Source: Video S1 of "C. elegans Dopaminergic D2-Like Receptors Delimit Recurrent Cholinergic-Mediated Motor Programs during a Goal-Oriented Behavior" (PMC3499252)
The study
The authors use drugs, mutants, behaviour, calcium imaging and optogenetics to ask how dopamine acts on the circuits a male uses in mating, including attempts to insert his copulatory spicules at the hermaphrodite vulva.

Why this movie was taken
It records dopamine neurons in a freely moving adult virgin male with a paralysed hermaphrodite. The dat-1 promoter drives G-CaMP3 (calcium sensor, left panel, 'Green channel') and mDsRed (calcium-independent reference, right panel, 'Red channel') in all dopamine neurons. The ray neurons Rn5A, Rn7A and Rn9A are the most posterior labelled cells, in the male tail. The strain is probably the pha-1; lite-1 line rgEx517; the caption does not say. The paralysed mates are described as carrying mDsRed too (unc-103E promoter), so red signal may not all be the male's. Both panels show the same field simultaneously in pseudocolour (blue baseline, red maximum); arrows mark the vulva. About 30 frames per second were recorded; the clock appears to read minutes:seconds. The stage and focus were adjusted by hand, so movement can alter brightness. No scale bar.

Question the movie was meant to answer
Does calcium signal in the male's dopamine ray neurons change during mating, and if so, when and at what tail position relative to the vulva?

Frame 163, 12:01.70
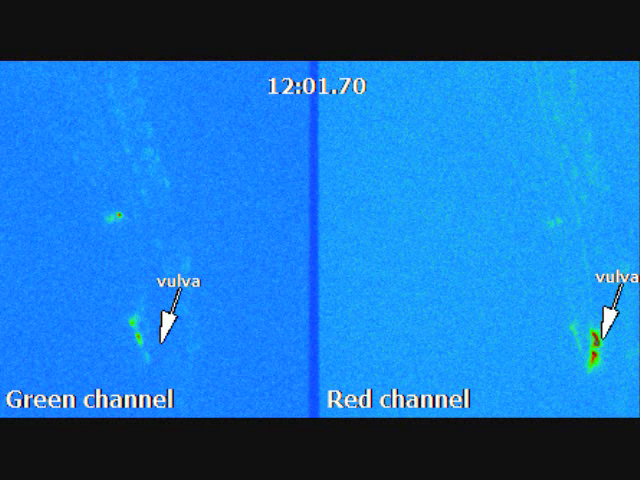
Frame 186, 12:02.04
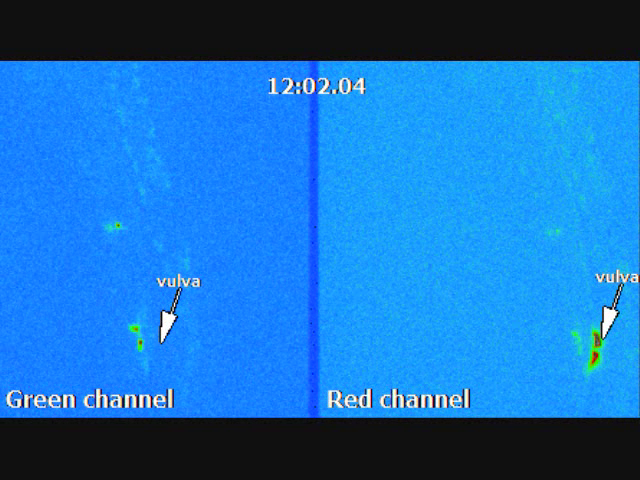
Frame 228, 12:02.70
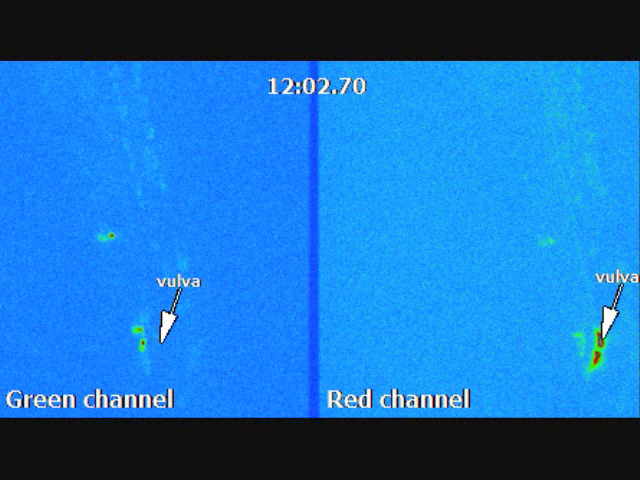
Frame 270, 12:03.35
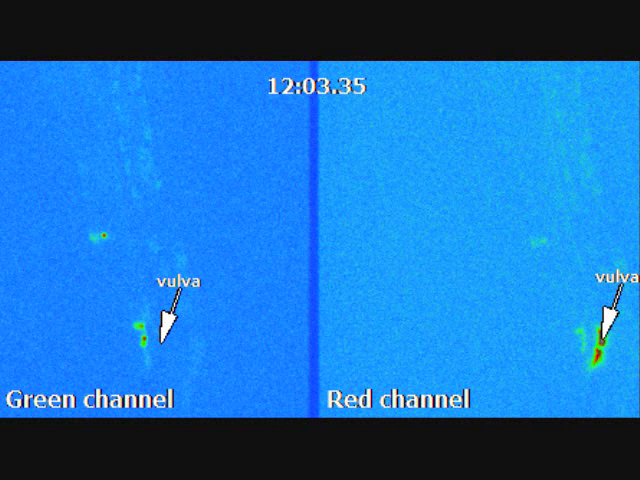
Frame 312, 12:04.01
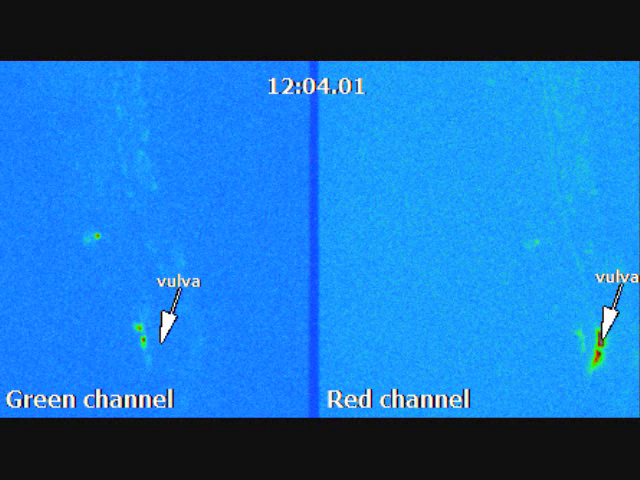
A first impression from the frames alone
A G-CaMP3 rise without an mDsRed rise begins as the tail brakes and lasts while the male holds at the vulva. Seen: G-CaMP3 in the leading half climbs as the tail stops (12:01.70 to about 12:02.3) and stays above its approach level to the end, easing only slowly. mDsRed there stays level, and the small pair farther up the male's body shows no matching sustained gain. Established: calcium raises G-CaMP3 but not mDsRed, and dat-1 labels the dopaminergic ray neurons. Inference: ray neurons probably carry a tonic signal tied to holding position rather than a brief contact flash. No rhythmic tail movement is visible, so whether unseen spicule prodding sustains it is open. One male, one stop, faint mDsRed and an uncalibrated pseudocolour scale limit confidence.

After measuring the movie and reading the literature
Worm tail neurons brighten at vulva, both colours
In one filmed male, the dopamine tail neurons brighten in the calcium colour when the tail stops at the vulva, but the calcium-blind reference colour brightens by a similar amount in both halves of the cell pair, so this clip does not show a clean calcium rise; the paper already plots sustained ray-neuron signal at the vulva in other analysed recordings.

What could not be tested comes first. The claim needs a calcium-insensitive male, stops away from the vulva, more males and raw linear images. None is available: this is one male, one stop and one doublet, in compressed pseudocolour.

The claim is that the leading half of the male's dopamine-neuron doublet gains calcium signal as his tail brakes at the vulva, keeps it while he holds, and does so without a change in the calcium-blind red reference.

The green part is real. As tail speed drops from about 99 to under 10 px/s, leading green ends 20-24% above its level just before the stop and eases late. A labelled pair farther up the body stays flat in green, so lamp and gain are unlikely causes.

Two parts fail. Leading green had been climbing since frame 1, so the rise does not begin at braking. And integrated red rises in both halves: 30-44% in the leading and 59% in the trailing half, whose green gains 78%. A box on the side away from the mate's glowing vulva gives green x1.47 and red x1.50, or x1.74 and x1.62 when narrower, and both ease together. The same index does pick up a true response in Video S2, where Ray7A green goes from 304 to 440 with red flat.

Several results go against my reading. By brightest pixels, leading red rises less than green, so that ratio goes up about 9%, although by disc it falls to 0.81-0.93. The trailing ratio is 1.00-1.32 depending on palette scaling. I expected sharper focus, but trailing spot width and sharpness do not change and leading sharpness hardly does; total green light still rises 25-37%. So I hold a shared, non-calcium factor such as bending or depth at only 55%, and a mainly real calcium rise at 30%. The shared rise is seen; the shorter doublet and reshaped trailing spot are seen; the cause is inferred.

The biology is already in the paper. The Video S1 caption announces increased ray activity during insertion attempts. Figure 3A and, by my eye, 5 of 7 wild-type traces in Figure S4A show elevation for seconds after contact, 2 of 7 do not, and the text ties it to arched posture and warns of about 20% artefact. A later paper recorded the same neurons in a continuously prodding male (figure not viewed). Glued-male work found A-type rays only rarely respond to touch, 4 of 20 worms.

So a sustained green rise is present, its independence from red is not shown, and a tonic calcium signal cannot be drawn from this clip. What might be new, a difference between the two halves, is weak.

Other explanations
Exclusive shares with the main explanation (55%).
1) Mainly a real calcium rise, with red lifted by other causes: 30%. For: trailing green +78% against red +59%, ratio x1.32 under square scaling; leading peak ratio about +9%; Fig 3A and S4A show such rises in other recordings. Against: leading ratio falls by disc and local background; a paper-style composite box gives -7 to -12% in frames 181-280; trailing red does not lag green. Untested: calcium-insensitive control.
2) Red rise mainly glow from the mate's mDsRed vulval cells: 10%. For: the red flank beside the leading half is raised; a fixed disc at one final leading position read 13 units before arrival. Against: the template estimate at the tracked positions is about 0 to 2 units, the trailing half gains red too, the vulval centroid moves away (x 593 to 599), and the side away from the vulva shows the same rise.
3) G-CaMP leak into the red channel: 4%. Red/green differs between spots, and Video S2 has green up with red flat, but on a different splitter, so not excluded.
4) Lamp, gain or bleaching: 1%. Backgrounds and the upper pair are steady.

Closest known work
Nearest: PMC3499252 (source, opened). Same cells, promoter and behaviour; sustained elevation plotted in S4A. Differs: composite ROI, and tied to arched posture rather than to holding. Nothing firm is left as new; only the per-half difference is not separated there.
PMC4103683 (opened as text passages; figure not viewed). Pdat-1 G-CaMP in rays 5, 7 and 9A, including a male continuously prodding (Fig 9 supplement 2B); no gross change after insertion. Same cells, mainly a later stage.
PMC5940728 (opened as text passages). Glued males, touch: RnB neurons respond; RnA neurons gave no response to 15 um and 4 of 20 worms responded above 20 um. The dopaminergic rays are A-type, so simple touch is a weak known trigger; no mating or vulva.
PMC9802279 (not opened, abstract only): PCA mechanosensation in vulva detection; different neuron.

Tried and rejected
First tracking locked onto on-screen text and was discarded. Two-Gaussian fits gave unstable red widths near the vulva; not used. Unregistered averages were motion-blurred; replaced by registered ones. Sharper focus as the main cause: not borne out by spot width or sharpness. Light merely packed into fewer pixels: rejected, total green rises. Rhythmic prodding: spacing and position peaks are slow (0.5-4 Hz); box green has its largest peak at 9.35 Hz, 4.5 times the median, with others at 15.75 and 0.98 Hz. That is near the paper's roughly 10 thrusts per second, but it is one weak peak among several in 65 distinct frames, untested against approach frames or a known prodding case, so prodding is neither shown nor excluded. Matching the clip to a Figure S4A trace failed.

